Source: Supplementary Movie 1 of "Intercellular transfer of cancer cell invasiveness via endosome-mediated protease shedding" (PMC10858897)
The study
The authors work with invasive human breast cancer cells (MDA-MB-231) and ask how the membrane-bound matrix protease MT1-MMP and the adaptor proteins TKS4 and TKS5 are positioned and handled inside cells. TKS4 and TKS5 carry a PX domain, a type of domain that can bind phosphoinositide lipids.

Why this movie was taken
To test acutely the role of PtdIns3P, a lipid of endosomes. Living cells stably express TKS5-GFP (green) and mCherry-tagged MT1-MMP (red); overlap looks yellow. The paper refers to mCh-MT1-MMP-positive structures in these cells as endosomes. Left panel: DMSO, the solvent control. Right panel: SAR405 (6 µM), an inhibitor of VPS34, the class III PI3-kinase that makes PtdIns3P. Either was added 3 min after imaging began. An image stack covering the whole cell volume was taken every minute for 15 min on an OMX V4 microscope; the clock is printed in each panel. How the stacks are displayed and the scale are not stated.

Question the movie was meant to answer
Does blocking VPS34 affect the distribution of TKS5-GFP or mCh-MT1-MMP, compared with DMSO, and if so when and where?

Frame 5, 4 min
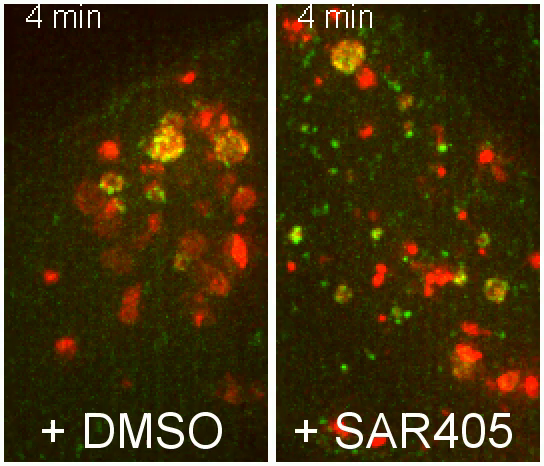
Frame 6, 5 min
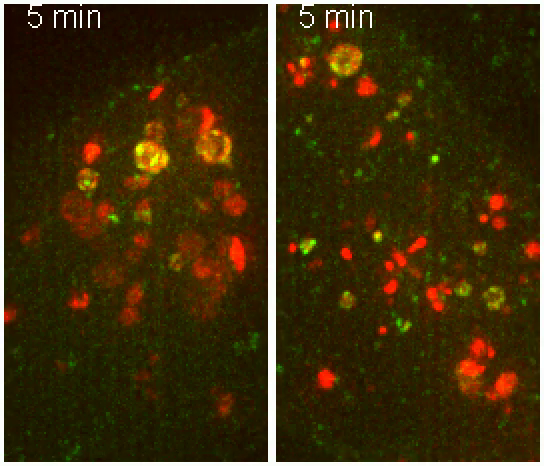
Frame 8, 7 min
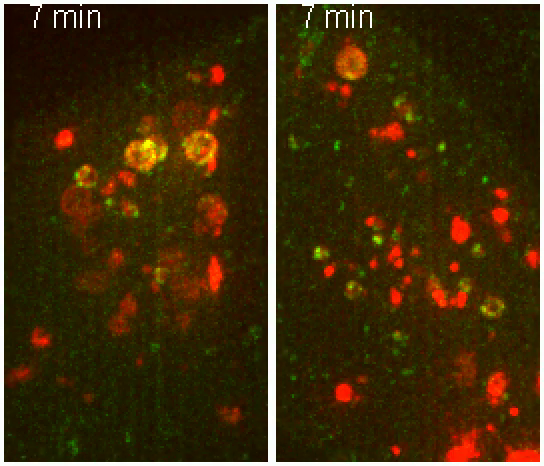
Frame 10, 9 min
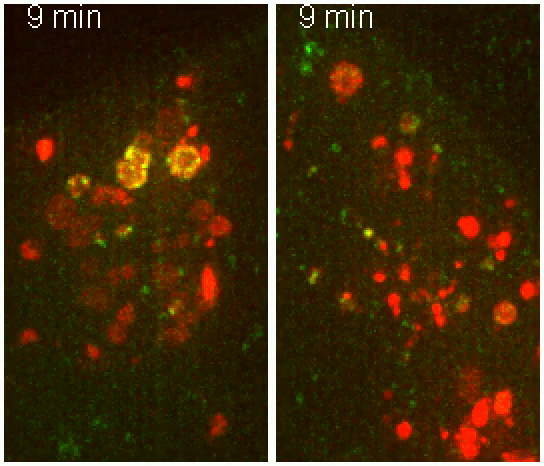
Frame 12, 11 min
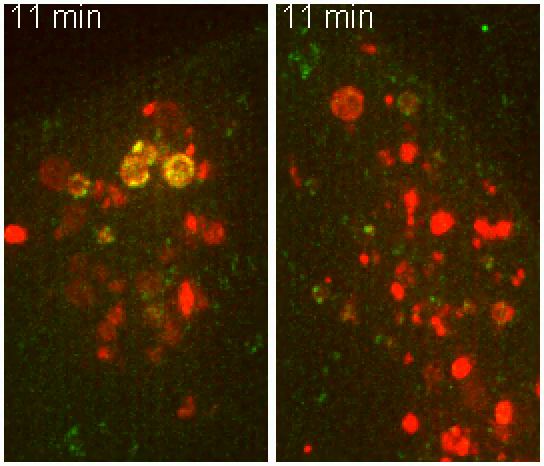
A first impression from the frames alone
TKS5 drains from endosomes after VPS34 block while MT1-MMP stays on the same membranes. Seen: after a lag, with the coat largely intact at 4 min, the largest endosome falls to about half its TKS5 at 7 min, a quarter at 9 min and under a tenth by 14-15 min. It keeps most of its MT1-MMP. The mid-sized ring follows nearly the same course, although its size and MT1-MMP content differ. Large DMSO endosomes keep strong rims. Inference: TKS5 residence needs continuing PtdIns3P synthesis, and lipid turnover rather than endosome size sets the rate. The shared slow decay also fits a coat in exchange with the cytosol.

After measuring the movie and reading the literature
TKS5 leaves endosomes after the PtdIns3P enzyme is blocked
In one filmed cancer cell given a drug that stops production of the endosome lipid PtdIns3P, the adaptor protein TKS5 came off most of the endosomes that could be followed within several minutes while MT1-MMP stayed on the largest one, a loss of TKS5 that the authors already report.

TKS5 is a cytosolic adaptor that sits on the MT1-MMP endosomes of invasive breast cancer cells. The first reader saw it drain away after VPS34 was blocked while MT1-MMP stayed. For the two endosomes named, that is real. On the largest, TKS5 is at 0.95 of its starting level at 4 min, 0.48 at 7 min, 0.24 at 9 min and 0.08 at 15 min, while MT1-MMP never falls below 0.8. The mid-sized ring ends at 0.06. Its MT1-MMP is not simply kept: red roughly doubles between 8 and 9 min beside a red vesicle.

The mechanism cannot be tested here: no lipid probe, FRAP, washout or resistant VPS34, and one cell per condition.

Across the SAR405 cell, 4 of 5 rings followed to the end lost at least 85% of their TKS5. Two of these four also lost red, to 0.26 and 0.36, perhaps through poor late tracking, so MT1-MMP retention is shown per endosome for only two. Total red structure signal is unchanged at 1.10. Green spot signal falls to 0.18, against 0.70 in DMSO, or 0.98 with dimming removed. DMSO is not perfectly steady: its large endosomes end at 1.59 and 0.69, and a small ring slides to about 0.50, roughly 0.7 after correction. SAR405 loss is still several-fold larger.

Movie 2 repeats the loss, to 0.27, with invadopodia at 1.03 in the end. Its endosomal signal had already slipped to 0.79 before the drug, and it has no DMSO panel.

That TKS5 needs continuing PtdIns3P production fits these data and the paper's PX-domain, R42A and fixed-cell inhibitor experiments. One shared rate set by lipid turnover does not: half-loss spans 6.9-9.9 min in four rings, and an edge ring, securely tracked from 8 min, still has 0.86 at 15 min. Fusion or ordinary variation could explain that ring. The lag is no longer than drug arrival could give.

The source paper already states the result, shows all sixteen time points in Supplementary Fig. 4c, and likens the timing to a 2xFYVE reporter. Related papers show the same for WDFY2 at this drug dose and for 2xFYVE and SGK3 within 1-2 min of another inhibitor.

Verdict: a true observation, already reported. Only the uneven loss is left as new, and it is a weak lead from one cell.

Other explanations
1. Photobleaching: the panel dims by about 30%, and may account for much of the DMSO ring's fall, but not for a 12-fold loss. Under 3% as main cause.
2. Focus or leaving the volume: excluded for the large endosome and mid ring, whose red persists, and displays are whole-stack projections. Possible for the low-lying endosome and for rings A and B late. Under 3% for the main result.
3. MT1-MMP leaves first and takes TKS5 with it: against, red held on the large endosome, rose on the mid ring and is unchanged in total. It cannot be excluded for rings A and B. Under 4%.
4. TKS5 moving into intraluminal vesicles: the paper shows this route, but loss from rims in minutes under VPS34 block is not what it predicts (inference). About 3%.
5. SAR405 acting other than through VPS34: no resistant VPS34 tested; R42A reduces endosomal TKS5 only modestly. About 5%.
6. For uneven loss: different lipid or phosphatase content, fusion with coated vesicles (edge ring lies beside green vesicles at 7 min), another lipid, ring-to-ring variation as in DMSO (0.50 to 1.59), or tracking error. Cannot be separated.

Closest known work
Nearest: PMC10858897 (opened; source) reports the same result from the same movie. Left as new: only per-endosome kinetics and the unevenness, from one cell.
PMC6599030 (opened, passages): GFP-WDFY2 under 6 uM SAR405, every 5 s for 15 min, DMSO as bleaching control; rapid loss. Same drug and dose, a FYVE protein.
PMC4209782 (opened, passages): VPS34-IN1 disperses GFP-2xFYVE almost fully within 2 min and PX-domain SGK3 within 1 min. Different inhibitor and cells; faster than TKS5 here.
PMC8946653 (opened, passages): VPS34 inhibition rapidly dissociates PX and FYVE probes; EEA1 has a fast and a gradual pool.
PMC6062606 (opened, passages): SAR405 removes most HRS, but a stable pool of HRS770 remains.
PMC8325962 (opened, passages): SAR405 displaces Phafin2 and JIP4 together.
PMC11893173 (opened, passages): VPS34-IN1 removes SNX10 (PX) puncta and rings.
PMC8590015: searched for SAR405, no match.

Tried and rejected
Bleaching, saturation and caption artefacts as causes. Delayed-exponential fits: onset 4.1 min and half-life 2.6 min (large), 3.6 and 3.6 min (mid); a sigmoid fits the mid ring slightly better (residual 0.035 against 0.038), so exchange with cytosol is not established. Random-position null. Small DMSO ring as added control: it fell to 0.50, so 'DMSO rings stay strong' was narrowed to the large ones and the panel. Reference 33 for mCh-2xFYVE could not be identified. Cytosolic rise was looked for and not seen; the projection makes that uninformative. The apparent rise to 1.44 of basal signal in movie 2 after correction borrows another cell's bleaching and is not used.

